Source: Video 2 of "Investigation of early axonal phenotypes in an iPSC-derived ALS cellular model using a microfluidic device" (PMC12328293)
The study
The authors grow lower motor neurons, induced from human iPSCs by doxycycline-driven NEUROG2, ISL1 and LHX3, in a two-compartment microfluidic device that guides axons through micro-slits. They compare control neurons with neurons carrying the homozygous ALS-linked mutation FUS_H517D.

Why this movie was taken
It is the FUS_H517D example of live imaging of axonal mitochondria; movie 1 is the control. Green is MitoTracker Green, which labels mitochondria. Single panel: a narrow vertical strip along a micro-slit, about 500 µm from the cell-body compartment, in normal medium at about 12-15 days of differentiation. One frame every 5 s, 280 frames; printed clock (min:s) 00:00 to 23:15. Stated field 8.28 µm wide by 82.8 µm high (the file's pixel proportions differ slightly); no scale bar. Which end faces the cell bodies is not stated.

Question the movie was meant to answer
How do mitochondria in these axons behave over about 23 min: do any move, how many, and in which direction?

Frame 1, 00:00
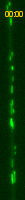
This strip follows one axon, or a few bundled axons, of human iPSC-derived lower motor neurons inside a micro-slit, about 500 µm from the cell bodies. The neurons, matched by file number to FUS_H517D, must distribute mitochondria along this distance to supply ATP and buffer calcium. In other neurons, kinesin-1 carries mitochondria outward and dynein carries them back along microtubules, through Miro/TRAK adaptors, while anchors such as syntaphilin hold many in place. Mutant FUS has been linked to impaired axonal transport in other models, so the recording asks how much of this traffic persists here.

At the start, the mitochondria form a discontinuous file of roughly fifteen separate rods and dots, about 1–6 µm long, aligned with the axon's long axis. Their spacing is uneven: some cluster closely, while one stretch of roughly 10 µm holds almost none. The brightest body, with its shoulder, is probably two or more overlapping mitochondria. Elsewhere rods lie side by side, either within one axon or in neighbouring axons sharing the slit. MitoTracker Green mainly reports mitochondrial mass, so brightness says little about membrane potential. One frame cannot separate anchored from moving mitochondria, and with the cell-body end unstated, later movement cannot be called anterograde or retrograde.

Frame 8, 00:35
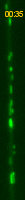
Most mitochondria in this stretch of axon hold their places over 35 s, as expected if anchors or idle motors dominate, though so short a wait cannot show permanent docking. The exception is a small mitochondrion at the clock-label end. It shifts about 1 µm outward in the first 5 s, slips back slightly by 00:10, and is gone from the field by 00:20, while the rod beside it stays. Motor-driven transport along microtubules best explains this; loss of focus is less likely because its neighbour remains sharp. Whether kinesin or dynein carried it remains unknown.

Farther along, a faint mitochondrion edges toward the compact, brighter one beside it, which shifts slightly the opposite way, narrowing their spacing by roughly 1 µm. Because they move in opposite directions past a nearly still rod, drift of the whole axon cannot explain it. Brief motor tugs or axonal flexing probably can. They remain separate, so there is no sign of fusion.

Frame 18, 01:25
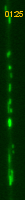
A fast mitochondrion has probably just entered this stretch of axon, the first sign of long-range transport within the strip. A faint rod appears at the end opposite the clock label at 01:15, and by 01:25 a thin streak runs alongside the pair near that end and past the faint, stationary mitochondrion. If these are the same organelle, its front covered roughly 15 µm in 10 s, about 1.5 µm/s, which points to a processive motor on microtubules. It heads toward the clock-label end, like the mitochondrion that left earlier; overlap with the resident rod makes its own length uncertain.

The side-by-side pair also slides apart lengthwise, by about 1–1.5 µm, mostly before 01:00, then nearly stops. Short motor pulls, or relative sliding of neighbouring axons, could do this; nothing shows fission. An oblique pair nearer the label compacts without proving fusion. Most others only share a slight drift, so the resident population remains docked.

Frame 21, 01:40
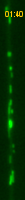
The axon is carrying one long, thin mitochondrion past its docked neighbours, which confirms that the earlier streak was a moving organelle. Its front advances beyond the two small paired dots by 01:30. At 01:35 its trailing end clears the faint resident rod, which stays behind as a separate mitochondrion, and by 01:40 only its tail emerges from beside the brightest body. It covers about 4–5 µm per 5 s, near 0.8–1 µm/s, slower than the earlier 1.5 µm/s estimate but still motor-driven and without a visible pause. It is probably about 10 µm long, its front now overlapping the residents beyond the brightest body. Passing beside them suggests a separate microtubule track or a neighbouring axon; nothing shows fusion.

The brightest body and several residents ahead shift about 0.5 µm the opposite way, while both ends of the file barely move. Local axonal flexing or stretch probably explains this. The oblique pair nearer the label has compacted into a rounded body, perhaps by reorienting; fusion remains unproven.

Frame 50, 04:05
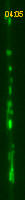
The axon sends its long mitochondrion, now fully visible at about 12 µm, on toward the clock-label end at roughly 1 µm/s; it leaves by 02:35 while the residents stay behind. A tiny mitochondrion appears in its wake just beyond the oblique pair by 02:20, either shed from its tail or simply uncovered. It then probably runs the opposite way, about 14 µm between 02:30 and 02:40 (near 1.4 µm/s), before slowing beside a docked rod, suggesting bidirectional traffic.

A second thin mitochondrion, about 7 µm long, passes the end pair opposite the label by 03:15 and follows the first at about 0.9 µm/s. It pauses just short of the brightest body at 03:35–03:45, resumes, and slows again beside it by 04:05, perhaps from lost motor engagement or a temporary tether. Another thin process now extends from the end pair toward the label: a third traveller overlapping the pair, or a resident stretching out.

The faint mitochondrion nearer the label wanders back and forth by about 2 µm while its neighbours barely move, consistent with competing motors. The compacted body again resolves into two lobes, weakening the case for fusion.

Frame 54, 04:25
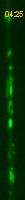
The axon now runs two long mitochondria in the same direction at very different speeds. The thin process at the end pair is resolved as a third traveller, not a stretching resident: by 04:10 it is a free rod about 10 µm long. It then accelerates from roughly 0.8 to 1.9 µm/s, passing the brightest body at 04:15–04:20 and overlapping the rod beyond it by 04:25, which explains that rod's sudden brightening. The second traveller has moved off again from beside the brightest body, but its front slows from about 0.7 to 0.3 µm/s.

The faster mitochondrion draws level with the slower one in a separate lane, so they probably ride different microtubules or neighbouring axons. Their speed difference may reflect motor engagement or local drag.

A small dot remains beside the end pair; it was probably hidden by overlap, and fission is unproven. Another faint dot appears near that end at 04:25, possibly a new arrival.

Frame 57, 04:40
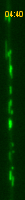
The two long mitochondria swap pace: the one in the separate lane now leads. If length identifies them, this is the second traveller, about 7.5 µm long, which recovers from its slowing to about 1–1.2 µm/s, passes the oblique two-lobed body and enters the mitochondrion-poor stretch by 04:40. The longer third traveller advances about 6 µm by 04:30, freeing the rod it had brightened, then slows beside the small resident, its front merging with the oblique body by 04:35–04:40. Because neighbours in one bundle change speed at different times, local control is likelier than a shared energy drop; changing motor engagement, roadblocks or a brief tether could each explain it. Overlap hides the third's exact ends, and fusion is unproven.

At the end opposite the label, one member of the pair slides about 1.4 µm away from the label by 04:40, against the travellers' direction. The faint arrival beyond it disappears, perhaps joining that rod's end or leaving focus. Other residents only drift slightly.

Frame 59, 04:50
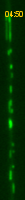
The third traveller frees itself and catches the second, so its slowing was a brief pause rather than docking. By 04:45 its front reaches level with its neighbour's, at about 1.2 µm/s. By 04:50 its tail has cleared the oblique body at roughly 1.4 µm/s, while the second slows to about 0.5 µm/s and then recovers to about 1 µm/s. Both now span the mitochondrion-poor stretch side by side, their fronts overlapping mitochondria at the label end. The oblique body, the small resident and a fainter neighbour all stay behind, so the earlier brightening was overlap, not fusion. Independent stop-and-go fits each organelle's own motors, tethers or local obstacles.

At the opposite end, the sliding member of the pair moves a further 3 µm or so away from the label by 04:45, then nearly stops, leaving its stationary partner. This short run at about 0.6 µm/s probably reflects a motor of opposite polarity, though a neighbouring axon sliding remains possible, and it strengthens the case for bidirectional movement.

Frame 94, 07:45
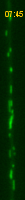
The axon clears its convoy and then sends its first clear long run the other way. Near the label, one long tail advances about 7 µm by 05:20 while the other stands still from 04:55 to 05:40; both have left by 06:15. From 05:50 a smaller mitochondrion runs away from the label, pauses briefly beyond the brightest body at 06:15–06:20, and is leaving the far end by 06:30. It covers more than 55 µm at about 1.4 µm/s on average. The faint wandering mitochondrion disappears as it passes, perhaps carried along. Meanwhile a small dot enters from the far end at 05:30 and travels about 25 µm toward the label at 0.7 µm/s, stopping beyond the brightest body by 06:05. Opposite runs at the same moment show both directions are active. A lull in fast traffic follows.

A 2-µm mitochondrion, revealed at the label end by 05:50, creeps about 4 µm away from it at 0.04 µm/s. The sliding rod at the opposite end returns beside its partner by 05:20, then retreats again; this reversal fits opposing motors or an axon sliding back and forth, weakening my earlier case for directed transport. The brightest body lengthens from about 4 to 6 µm, probably as overlapping mitochondria slide apart.

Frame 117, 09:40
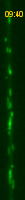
Traffic resumes with three fast runs, all away from the clock-label end and opposite to the earlier convoy. One mitochondrion leaves the label end at 08:00, briefly brightens the oblique pair at 08:05, appears beyond the brightest body at 08:25, and reaches the opposite end by 08:40. It covers about 70 µm at a steady 1.8 µm/s or so, leaving the residents in place. A second, about 3.5 µm long, starts near the label at 08:25 and averages about 1.1 µm/s, slows to 0.4 µm/s by 09:00, then speeds up past the brightest body by 09:25. A third appears near the label at 09:30 and is beside the small resident by 09:40. A faint dot follows the same way more slowly.

These runs strengthen the case for bidirectional transport. Axonal microtubules are typically plus-end-out, so opposite directions imply kinesin one way and dynein the other, though which is which remains unknown. These travellers are shorter than the 7–12 µm convoy members.

The rod creeping from the label end adds another 2.5 µm or so, while most residents stay docked. Lengthening of the far-end rod at 09:40 is probably the second traveller overlapping it, not growth.

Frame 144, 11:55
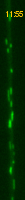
The axon completes its third fast run, then shifts to slow, short-range repositioning. The third traveller passes the brightest body, is beside the faint pair at 09:55 and reaches the far end by 10:05, averaging about 1.8 µm/s. The second, which had overlapped the far-end resident, lingers beside the end rod until about 10:00, and both are gone by 10:15; this confirms overlap rather than growth. The faint dot probably reverses, returning about 23 µm toward the label by 10:05 at 0.9 µm/s, so one mitochondrion can travel both ways.

No long run follows. A thin mitochondrion between two nearly fixed neighbours creeps about 3 µm toward the label, and one lobe of the oblique pair slides almost 2 µm the same way after 10:50 while its partner stays. At roughly 0.03 µm/s, this suggests intermittent motor pulls against tethers, or axons sliding past one another. The rod creeping from the label end nearly stops; a faint dot reaches it by 10:50, so its brief lengthening is probably overlap.

By 11:10 the brightest body resolves into two offset rods, supporting overlap. A faint dot separates from one of the faint pair by 11:55; hidden overlap is as likely as fission. Another small mitochondrion appears at the far edge at 11:10, then barely advances.

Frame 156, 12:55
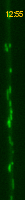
The axon stays in its lull: no long run crosses the strip. The clearest net movement is by the small mitochondrion that has been creeping from the label end since 05:50. It advances about 2 µm, at roughly 0.04 µm/s, and draws level with the oblique pair by 12:55, in a lane just beside it. The two lobes of the pair hold their places, so this is a passing or arriving organelle rather than a lobe moving. The rod at the label end withdraws slightly, and other residents jostle over 1–2 µm, as tethered mitochondria pulled by weak opposing motors would, though neighbouring axons sliding could do the same.

One of the faint pair moves about 2 µm toward the label while its partner moves less. Farther along, a small dot and the bright rod close their gap by about 1.5 µm without clearly fusing.

The brightest body bulges sideways from 12:15, and its label-side rod looks beaded by 12:55. An overlapping mitochondrion shifting or bending probably explains the bulge; the beading could be constriction or several organelles end to end, so fission is unproven.

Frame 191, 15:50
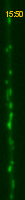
The axon carries the creeping small mitochondrion past the oblique pair and on away from the label end. It overlaps one lobe by 13:25, emerges beyond it by 13:40 in the same outer lane it arrived in, and covers about 13 µm by 15:50, passing the small resident near 15:00. Both lobes of the pair remain, so passing explains the brief brightening and separation without fusion or fission. Its roughly 0.09 µm/s is at least double its earlier creep but ten to twenty times slower than the long runs. No reversal appears, so intermittent motor engagement or high drag is likely, perhaps easing once it had passed the pair. A fainter body probably travels ahead.

The label-end rod creeps about 2 µm the same way, beyond the residents' shared drift of about 0.7 µm. The small dot beside the faint pair moves almost 2 µm the other way, so opposing movements continue. The beaded rod beside the brightest body smooths by 13:55 without separating, weakening the case for fission. No fast run crosses the strip.

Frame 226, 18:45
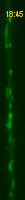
The axon continues to carry the small mitochondrion that passed the oblique pair, which covers another 17–18 µm away from the label. It slips past the paired rods and is beside the brightest body by 18:15, so that body's new side bulge is overlap, not budding. The fainter mitochondrion ahead advances by almost the same amount, staying about 9–10 µm in front as both speed up and slow down together, at 0.1 µm/s on average. Such matched pacing weakens my earlier idea of independent intermittent motor engagement; both probably ride in one sliding process or are mechanically coupled.

A long, thin body enters from the label end by 16:50, heading the same way. It advances unevenly: it slows near the label, steps about 4.5 µm between 18:00 and 18:05, then nearly halts as its front overlaps one of the oblique pair by 18:20. A gap within it at 18:20–18:35, filled again by 18:45, suggests two mitochondria moving end to end rather than one 10-µm organelle. Either way, large mitochondrial cargo also moves in this direction, on average far slower than the convoy. Fusion is unproven. Residents mostly share a small, reversible drift of about 1 µm.

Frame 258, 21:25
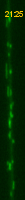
The axon keeps moving several mitochondria slowly away from the label end, each at its own pace, while one turns back. The long body parts at 19:10 into two: the front rod, about 7 µm, goes on and leaves the oblique pair's resident partner behind, so overlap, not fusion, joined them. The rear one, about 5 µm, withdraws roughly 5 µm toward the label by 19:40 and stays there. They had already shown a gap, so two organelles lying end to end fit better than fission, and opposite headings suggest separate motors. The front rod covers about 12.5 µm, near 0.08 µm/s, nearly pausing around 20:05–20:30. A small dot trails it by 21:00; its origin is unclear.

The small mitochondrion that passed the oblique pair advances about 15 µm to reach the rod near the far end by 21:25. The fainter one ahead moves in steps, and their gap shrinks from about 9 to 5.5 µm by 20:30, so my shared-process idea looks wrong; separate motor engagement or drag fits better.

Another small mitochondrion enters at the label edge by 18:55, waits until 20:15, then moves inward. Most residents only shift reversibly by 1–2 µm.

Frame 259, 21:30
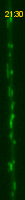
The axon and its mitochondria move together over these 5 s. Every resident shifts sideways by about 0.5 µm and away from the label by roughly 0.2–0.3 µm, while their spacing and order hardly change. A shift this uniform along the whole strip means the device or stage moved, or possibly that the bundle slid sideways in its slit; it is not transport. The slow travellers therefore show no clear run of their own, as expected at about 0.1 µm/s, which would carry them only about 0.5 µm.

One local difference remains beside the brightest body. The connection between its shoulder and the next rod toward the label fades, while the shoulder and the stretch beyond it brighten. A small overlapping mitochondrion may have slipped 1–2 µm away from the label, in the direction now prevailing, but a focus change with the shift could look similar. Neither fission nor fusion is shown.

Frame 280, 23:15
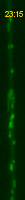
The axon ends the recording with several mitochondria moving away from the label end at unequal speeds, while most residents hold place. The small dot that trailed the long mitochondrion waits until 21:40, then overtakes it, running about 20 µm at 0.6–0.7 µm/s until 22:15 and then slowing near the brightest body, where overlap probably hides it by 23:00. The long one advances about 14 µm at 0.13 µm/s, nearly pausing around 22:05–22:20, and now lies alongside the resident pair. This overtaking points to separate tracks or axons and individual motor engagement. The small mitochondrion that crept in from the label end leaves the far-end rod and covers about 14 µm to reach the field edge, having crossed nearly the whole strip. A faint dot beside the label-end rod at 22:20 probably ran to the small resident by 22:40, near 0.9 µm/s.

Overall, transport persists in both directions: an early convoy toward the label, then fast runs mostly the reverse until about 10:15, then mainly slow travel away. Without the cell-body end, polarity cannot be assigned, and one strip cannot show a FUS defect.

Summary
The axon, or small bundle, keeps a mostly docked file of mitochondria and sends a minority past it. In other neurons, kinesin and dynein move mitochondria along microtubules while anchors such as syntaphilin hold residents. Here, a small mitochondrion left at the clock-label end by 00:20. Three long mitochondria, about 7–12 µm, then ran toward that end: one at 01:15–02:30 and two that entered at about 03:05 and 03:50 and left by 06:15. They reached about 1–2 µm/s, slowing, parking and recovering independently. Traffic overlapped in both directions at 05:30–06:30, when a dot moved about 25 µm toward the label while a shorter mitochondrion ran the opposite way. Three more short mitochondria ran away from the label at 08:00–10:15, at about 1–2 µm/s. Afterwards no fast run crossed the whole strip. One small mitochondrion crept from the label end at 05:50, passed the oblique pair at about 13:30 and reached the far edge by 23:05, and a longer one followed from 16:50. Residents mostly jostled by 1–2 µm. Apparent joining and beading usually resolved as overlap; no fusion or fission was established.

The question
Partly answered. Most of the initial fifteen or so mitochondria stay docked or jostle, but transport clearly persists in both directions. Toward the label, three long travellers are clear, plus the small early leaver and the dot at 05:30–06:05. Away from it, four fast runs are clear (05:50–06:30 and three at 08:00–10:15), plus the slow creeping mitochondrion (05:50–23:05), the long one (16:50–23:15) and the dot overtaking it (21:40–22:15). Several fainter ones are probable, including a dot that reversed at about 09:40. Overlap makes these minimum counts. The unstated cell-body end prevents calling either direction anterograde or retrograde. The control strip (movie 1) also holds mostly docked mitochondria crossed by fast runs in both directions, for example at 03:30–04:35 and 18:25–21:20. One strip of each genotype therefore cannot show a FUS effect, although motor neurons from other FUS-ALS patients had axonal transport defects (PMC5636840).

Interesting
First, fast traffic changed from a convoy toward the label to runs mostly away from it, and after about 10:15 gave way to mainly slow travel. This could reflect chance bursts, changing motor engagement, or imaging stress as the dye fades. The change is fairly certain here, its cause is not; the control, imaged the same way, still shows runs late. Test it with longer, low-light recordings of many axons with the cell-body end marked, and varied light dose.

Second, one mitochondrion crossed about 70 µm in 17 min without a long run: roughly 10 µm in the first 7 min, then 60 µm at about 0.1 µm/s after passing the oblique pair. High drag, intermittent motors or sliding axons could explain this. I am confident of the slow net movement, fairly confident it is one organelle, and less so of motor drive. Image mitochondria with sparse membrane and microtubule labels, then partially inhibit dynein or kinesin-1.

Third, the convoy mitochondria were unusually long yet fast, and passed residents without proven fusion, while the fast travellers the other way were shorter. Long forms may reflect low fission before transport, or end-to-end organelles moving together, as the late long body, which parted into two at 19:10, suggests. Length is moderately certain. Test with super-resolution imaging, photoactivated matrix markers and DRP1 or mitofusin perturbation, in control and mutant axons.

